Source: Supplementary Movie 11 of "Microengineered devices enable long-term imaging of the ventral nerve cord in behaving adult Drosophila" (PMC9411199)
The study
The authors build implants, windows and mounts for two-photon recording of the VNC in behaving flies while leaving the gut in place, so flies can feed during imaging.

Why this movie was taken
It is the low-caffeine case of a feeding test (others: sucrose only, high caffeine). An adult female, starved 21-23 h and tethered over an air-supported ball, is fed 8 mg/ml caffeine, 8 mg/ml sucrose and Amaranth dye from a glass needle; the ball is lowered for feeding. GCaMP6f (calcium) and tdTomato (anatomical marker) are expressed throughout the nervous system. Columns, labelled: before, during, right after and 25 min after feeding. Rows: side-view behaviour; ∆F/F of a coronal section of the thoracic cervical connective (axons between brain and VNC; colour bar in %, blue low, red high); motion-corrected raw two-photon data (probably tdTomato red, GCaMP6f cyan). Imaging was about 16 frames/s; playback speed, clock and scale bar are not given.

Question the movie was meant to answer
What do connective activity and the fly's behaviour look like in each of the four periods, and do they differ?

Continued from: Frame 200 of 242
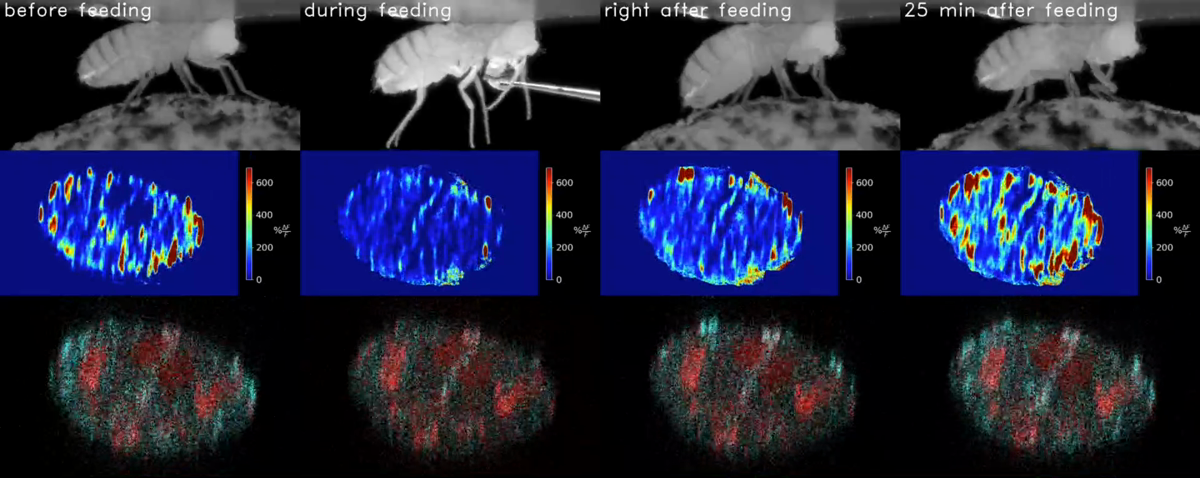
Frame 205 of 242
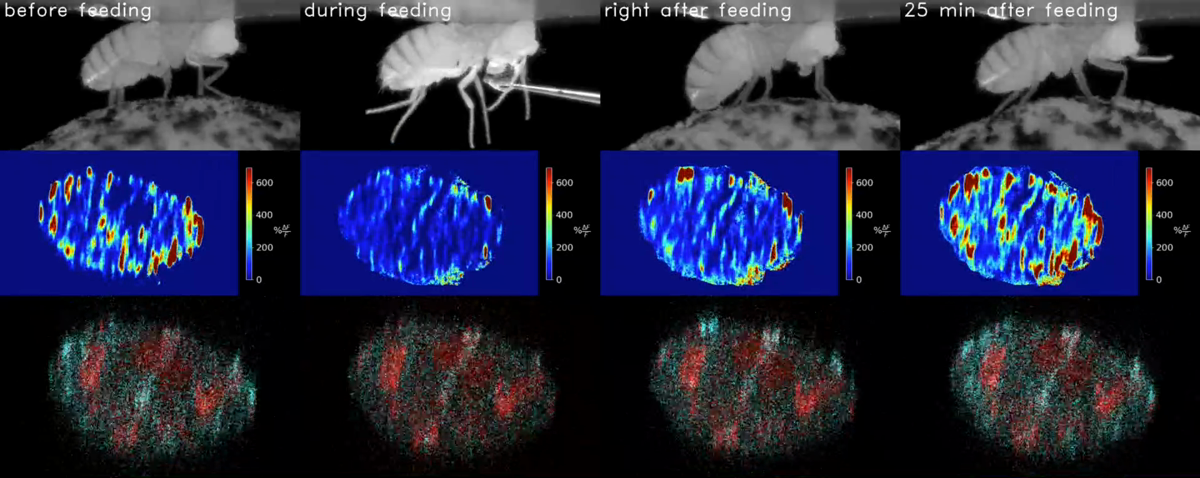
At 25 min, the fly goes back to stepping instead of grooming. Its folded forelegs come down, plant and reach again, ending with one stretched straight ahead as the ball turns, so the fold I suggested might begin foreleg rubbing was probably a brief part of a step. The connective holds its high level through these changes, consistent with sustained locomotor drive or arousal rather than limb-by-limb signalling, although saturated axons could hide modulation.

Right after feeding, the fly ends a long still spell: its legs begin to shift and its abdomen starts toward the ball for the third time. Ventral and core axons have brightened only slightly so far, and GCaMP6f may lag a response.

During feeding, a hanging hind leg swings out behind the body while the connective stays quiet, so this brief unloaded leg movement recruits few axons. Before feeding, the fly keeps moving on the ball, its forelegs folded beneath the head, and its wider axon set, including some core spots, keeps strengthening.

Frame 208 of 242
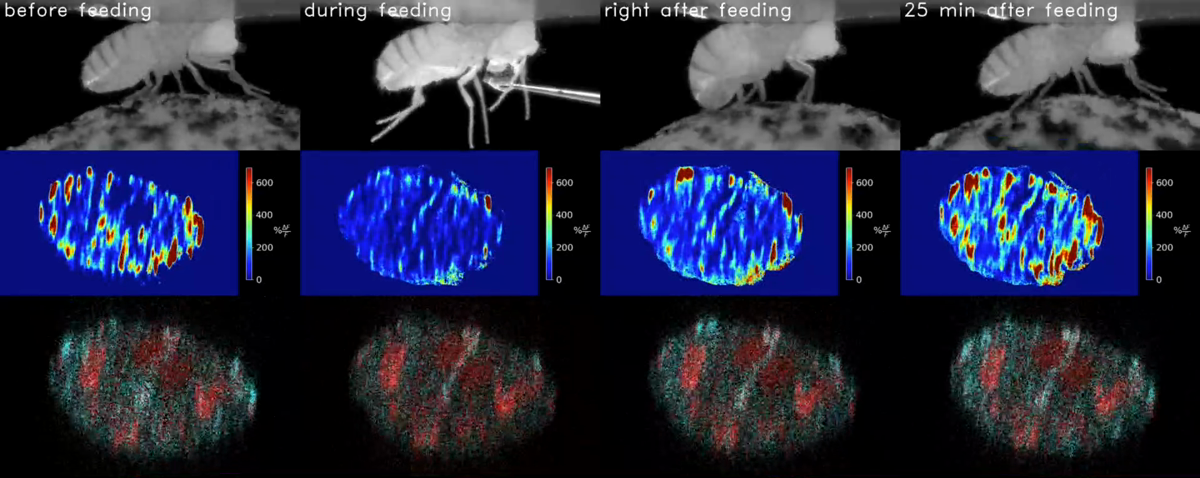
Right after feeding, the fly deepens its third abdominal bend, curling the tip under toward the ball, and the connective starts to rise. Its legs shift and the ball turns at the same time; ventral-side axons gain about a tenth, some core and lateral axons brighten faintly, and the strong dorsal-edge group persists. Because leg movement and bending begin together after the still spell, this rise could carry stepping drive, leg feedback, or signals tied to the abdomen, and the order cannot separate them. No egg or excreta is visible.

At 25 min, the fly completes another step cycle, its forelegs planting, swinging out and reaching down to the ball, while the connective holds its high plateau. Before feeding, the fly swings a foreleg ahead and lowers it, and its active axons continue a slow climb that spans many leg movements. During feeding, the hanging hind legs kick out together behind the body and the connective stays quiet, with few axons responding at once.

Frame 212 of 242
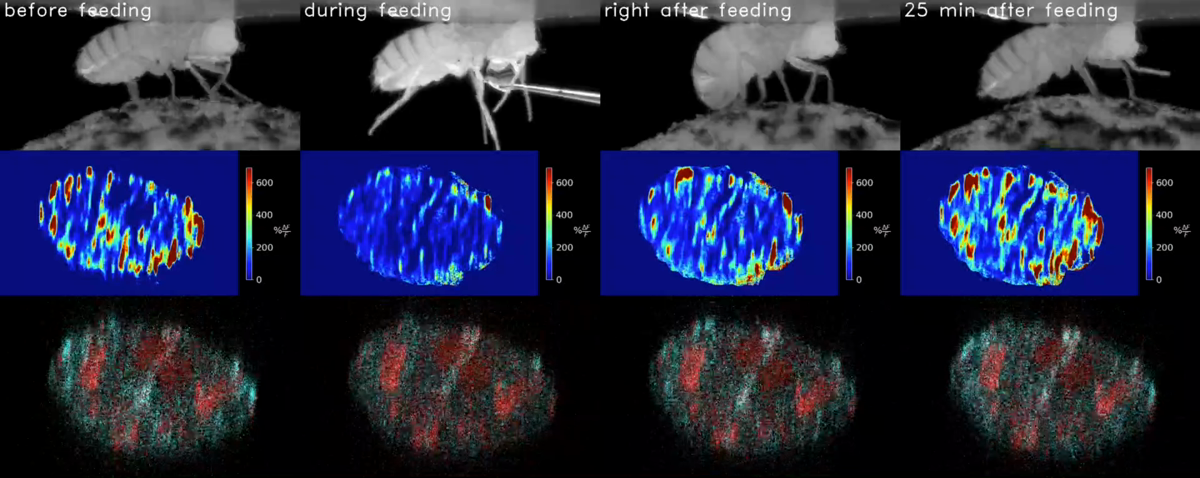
Right after feeding, the fly holds its abdomen curled to the ball while its legs reposition and the ball's surface shifts, and the connective keeps rising. Ventral and lateral axons and paired spots in the core strengthen over these frames. The core spots resemble those that brightened in the earlier bout, when stepping and bending also overlapped, so a shared movement-bout signal is likely; whether it belongs to the legs or the abdomen remains open. Bending and leg movement can evidently run together, so the abdominal posture does not require the legs to stop.

At 25 min, the fly lifts both forelegs clear of the ball, plants them and extends one again, yet the connective holds its plateau. A single step cycle is probably too brief to move GCaMP6f signals that are already high, and saturated axons could hide small changes.

Before feeding, the fly keeps stepping and its active axons continue their gradual climb, core included. During feeding, the legs swing more vigorously in the air; the connective brightens slightly overall while one ventrolateral spot fades, so unloaded movement is not wholly silent.

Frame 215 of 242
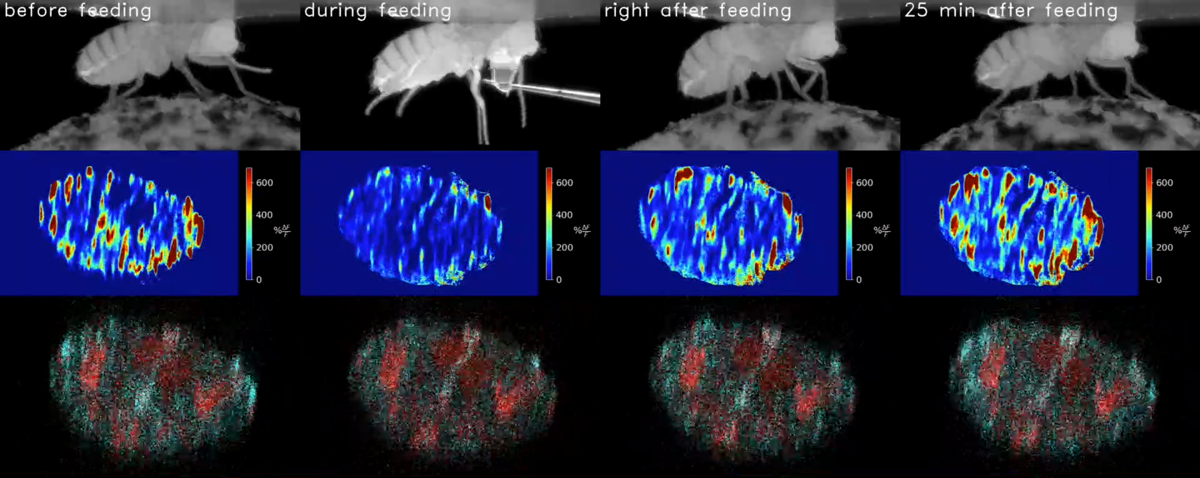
Right after feeding, the fly ends its third abdominal bend while stepping: the abdomen stays curled at first, then swings up within a couple of frames as the legs reposition over the shifting ball. The connective shows no drop; core, lateral and ventral-side axons keep rising slightly, and the dorsal-edge group stays high. Activity that outlasts the posture, as it did after the previous bend, points to the wider movement bout rather than to holding the bend itself, although the release is too recent to exclude a GCaMP6f-delayed decline. No egg or excreta is visible.

At 25 min, the fly raises and extends a foreleg, then plants it, while the connective keeps its plateau. Before feeding, a foreleg swings from beneath the head to straight ahead as the slow climb in its active axons continues, again fitting sustained rather than step-by-step signals. During feeding, the drop stretches between the mouthparts and the needle as the hanging legs rearrange, and the connective remains low despite a slight overall rise.

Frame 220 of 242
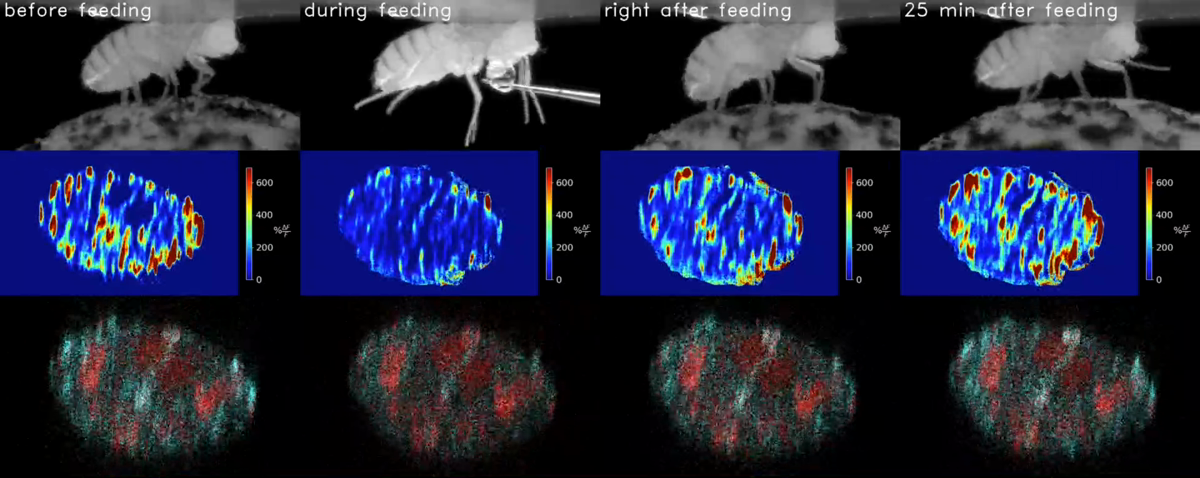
Right after feeding, the fly goes on stepping with its abdomen mostly raised, and the connective keeps rising rather than falling with the end of the bend. The legs swing, plant and shift as the ball moves; lateral, ventral-side and core axons strengthen modestly, while the dorsal-edge group eases a little from its peak. Traffic that still climbs after the abdomen has lifted fits stepping drive or leg feedback better than a signal for the posture itself, and it again separates the dorsal-edge group from the rest.

During feeding, the fly swings a foreleg forward to the needle and then splays its hanging legs, with the hind legs trailing again. One small ventrolateral spot brightens and some ventral axons strengthen faintly, so vigorous unloaded movement may recruit a few axons, though far fewer than walking on the ball.

Before feeding, the fly plants its outstretched foreleg and then folds it beneath the head, and its core, ventral and lateral axons climb further, about a tenth in these few frames. At 25 min, the forelegs fold, plant and reach again while the high plateau holds or edges up, again fitting sustained rather than step-by-step signals.

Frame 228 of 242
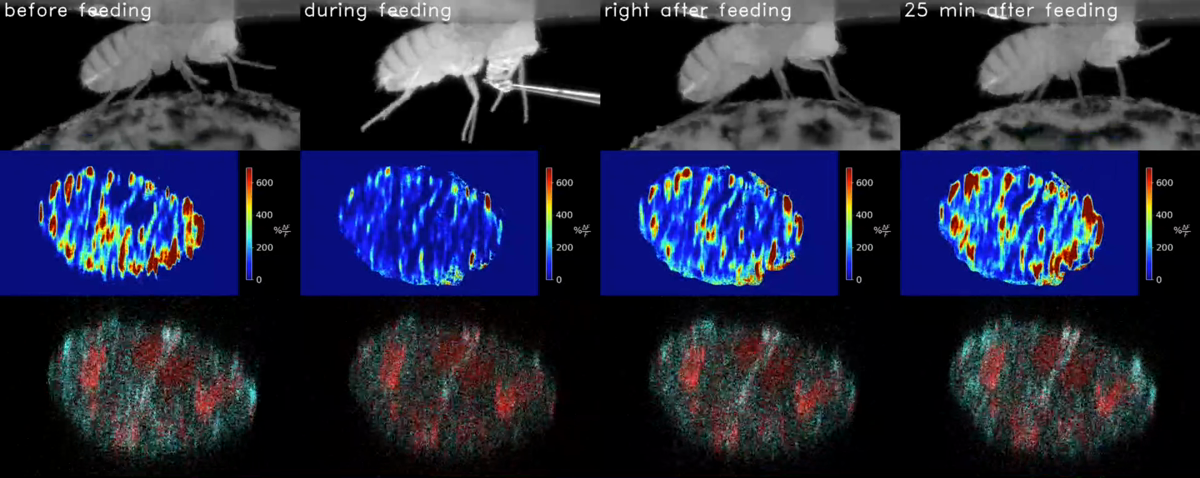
Before feeding, the starved fly's connective now reaches the level seen at 25 min. It keeps stepping, unfolding a foreleg and swinging it ahead, and core, ventral and lateral axons brighten by about a seventh in these frames, continuing the climb of the whole stepping bout. Ventral and core axons match the 25-min pattern, and one lateral edge exceeds it, while dorsal axons remain weaker. Such recruitment evidently needs neither sugar nor caffeine; walking history is a sufficient explanation for most of the contrast between periods.

At 25 min, the fly cycles its forelegs through reach, plant and a final high lift as the ball turns, with the connective edging up from its plateau.

Right after feeding, the fly keeps stepping with its abdomen out of the deep bend; a foreleg swings ahead and plants as the ball turns. Core and lateral axons rise further but more slowly, and the dorsal-edge group eases while staying high, as expected if continued leg movement sustains the traffic.

During feeding, the hanging legs shift and the connective stays quiet.

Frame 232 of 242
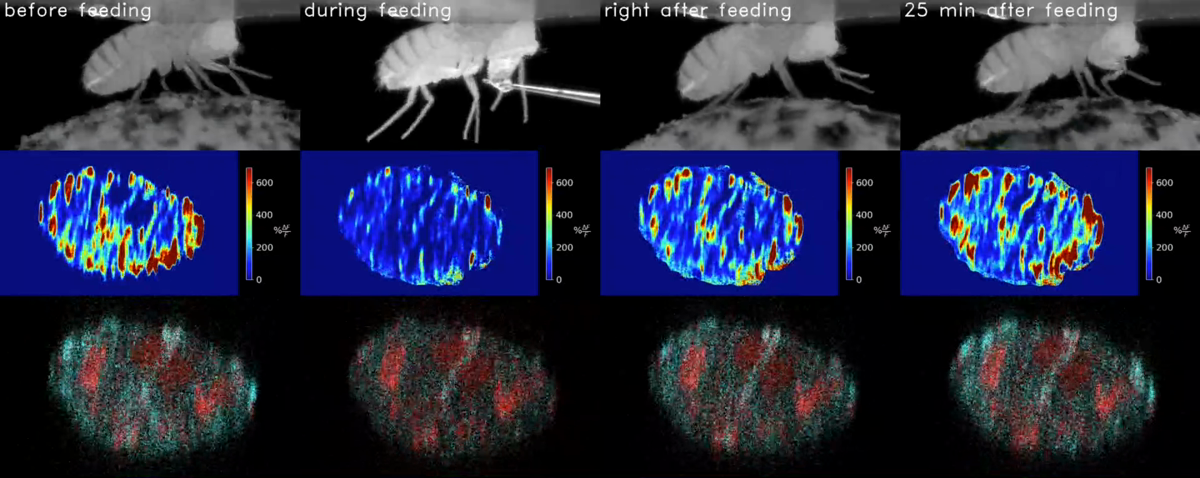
In all three on-ball periods the fly keeps stepping while the connective stays near or slightly above its existing level, as expected if walking-linked axons carry sustained drive or body-state feedback that GCaMP6f smooths across steps. Before feeding, the forelegs plant and one swings out again; right after, a foreleg reaches, plants and reaches again over a shifting ball; at 25 min, the raised foreleg comes down, reaches once more and folds beneath the head. Right after feeding, the rise of ventral and core axons flattens into a plateau.

With the starved fly walking, its ventral and lateral axons keep the 25-min level and well exceed those right after feeding, although dorsal axons remain stronger at 25 min. How long and how steadily the fly has walked probably explains much of this order, whereas the dorsal difference could reflect another state.

During feeding, the trailing hind legs swing forward and part, yet the connective stays quiet, so unloaded leg movement again recruits few axons.

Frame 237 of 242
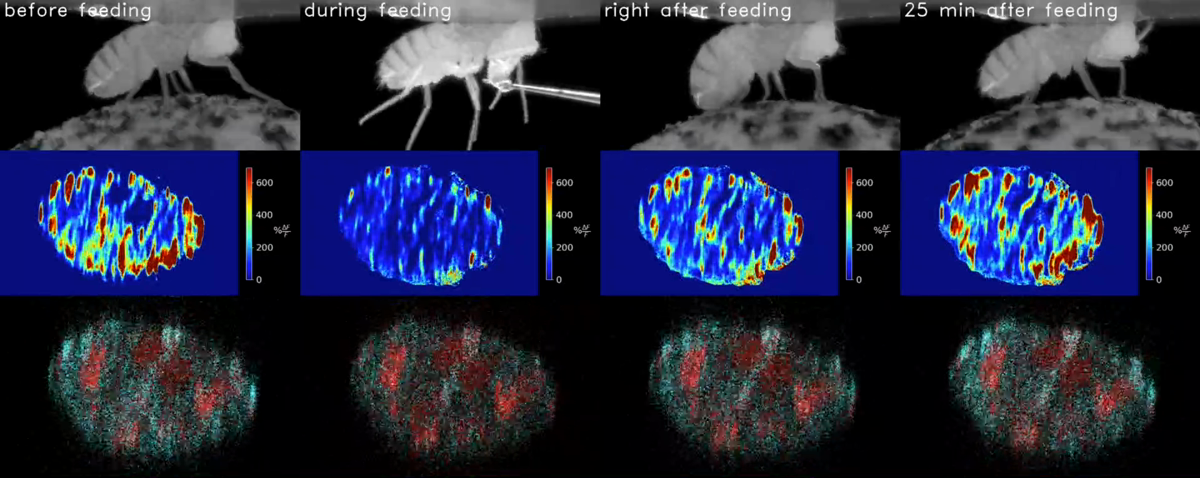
Right after feeding, the fly starts a fourth abdominal bend: its foreleg comes down from a reach, and within about two frames the abdomen swings toward the ball, without a matching change in the connective. Ventral, core and lateral axons stay at the plateau already reached in this stepping bout, and the dorsal-edge group eases slightly. Entering the posture therefore adds little traffic of its own, which fits control within the VNC or through a few descending and ascending axons too sparse to stand out. The bend is too new to exclude a GCaMP6f-delayed response. Its repetition points to a recurring motor program rather than a single postural slip. Among the periods shown, such deep bends appear only right after the meal, so feeding might promote them, but one fly cannot establish that, and no egg or excreta is visible.

Before feeding and at 25 min, the fly keeps stepping with little change in its active axons, again fitting sustained walking signals. During feeding, the hanging hind legs trail, come forward and splay while the connective stays quiet.

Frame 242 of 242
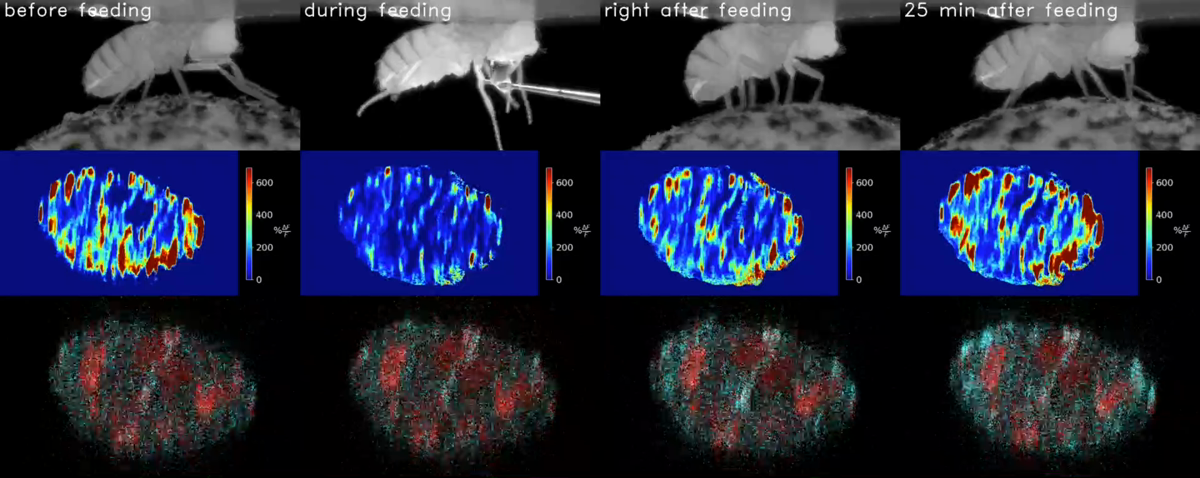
Right after feeding, the fly holds its fourth abdominal bend while its legs reposition and spread on the ball, and begins to lift the abdomen in the last frame; the connective still shows no matching rise. Ventral, core and lateral axons keep their level and the dorsal-edge group eases a little, so a delayed GCaMP6f response is less likely, though the movie ends too soon to exclude one. This is the clearest bend without added traffic, because it falls on an existing plateau.

Before feeding and at 25 min, the forelegs reach out and plant again on largely unchanged high activity, as expected for smoothed walking signals. During feeding, the trailing hind leg rises and another leg swings forward, and the connective brightens slightly but stays far below walking levels.

Across the movie, the periods do differ, but movement orders them: traffic is lowest in the starved fly's early standing, low and steady during the meal, and highest in sustained walking, both at 25 min and at the end of the pre-feeding period. This fly therefore cannot show that sugar or low caffeine raised it.

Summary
The cervical connective carries descending commands from brain to ventral nerve cord and ascending reports of body state back. GCaMP6f shows calcium in these axons but not their direction. Traffic followed sustained movement more than single leg actions, as in other work where most descending axons and most ascending axons encode walking or resting states rather than joint angles (PMC9605690, PMC10076225). There is no clock, so times are frame numbers; percentages are approximate averages across the section.

At 25 min, ventral-side axons rose with stepping (frames 8-28, 44-61, and from 90), faded in pauses (29-43, 62-89), then stayed high. Right after feeding, a broad background dimmed, was boosted by a movement bout (115-156), dimmed again in stillness, and rose from about 203 to the end. The abdomen bent deeply four times (116-121, 138-143, 205-213, 236-242). Before feeding, the starved fly stood with repeated proboscis extensions (to about 80) and little traffic, showed a transient recruitment (peak 97), then a steady climb while stepping (168-242). During feeding, with legs hanging, the drop shrank early (12-46) and the connective stayed low, rising slightly when the legs kicked late.

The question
The movie answers partly. Before feeding, activity begins sparse (about 70%) and ends highest of all (about 290%). It stays near 100% throughout feeding, is intermediate and variable right after (about 130-210%), and is high throughout at 25 min (about 180-275%). Behaviour differs too: standing, proboscis extension and raised forelegs, then stepping; hanging legs with a drop at the mouthparts; reaching, stepping and abdominal bending; then prolonged stepping with pauses.

The ranking is not fixed, because before-feeding activity passes the 25-min level near frame 225; only dorsal axons stay stronger at 25 min. Locomotion therefore explains much of the contrast. The sucrose-only fly (Supplementary Movie 10) also averages highest at 25 min and also matches that level when it walks before feeding, so the pattern does not point to caffeine. This fly shows nothing like the slow wave that spreads through the connective of the motionless high-caffeine fly (Supplementary Movie 12). One fly cannot separate sugar, caffeine, time and walking history, and saturated hotspots hide further differences.

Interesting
1. Deep abdominal bending appears only right after feeding; a brief shallower dip occurs at 25 min (103-105), and small dips occur in the sucrose-only fly. The first three bends come during rises that also accompany stepping and outlast the bend; the fourth adds nothing to a plateau. Bending may thus need few connective axons, as suggested by descending neurons whose activation triggers the egg-laying bend (PMC10356611). I am confident of the bends, moderately so that they add little traffic, and unsure of any link to feeding. Repeat with sham and water meals, score egg-laying and defecation, and image those descending neurons.

2. Dorsal-edge axons brighten while ventral and core axons fade right after feeding (164-200), then ease as the others rise (208-242). They may carry arousal, posture or internal-state signals rather than walking. In other work, walking-related descending axons lie in the dorsal connective (PMC9605690), so the ventral walking-linked cluster here may include ascending axons. Confidence is moderate for the separation, low for the function. Label descending and ascending lines separately and regress activity on tracked behaviour.

3. Hanging legs kick late in feeding with only a slight rise, whereas stepping on the ball recruits many axons. Ground contact or load feedback could matter, but the sucrose-only fly's connective brightens clearly when its hanging legs move vigorously, so vigour or duration may matter more. Confidence in a load effect is low. Lower the ball without food, feed on the ball, and silence leg load sensors.

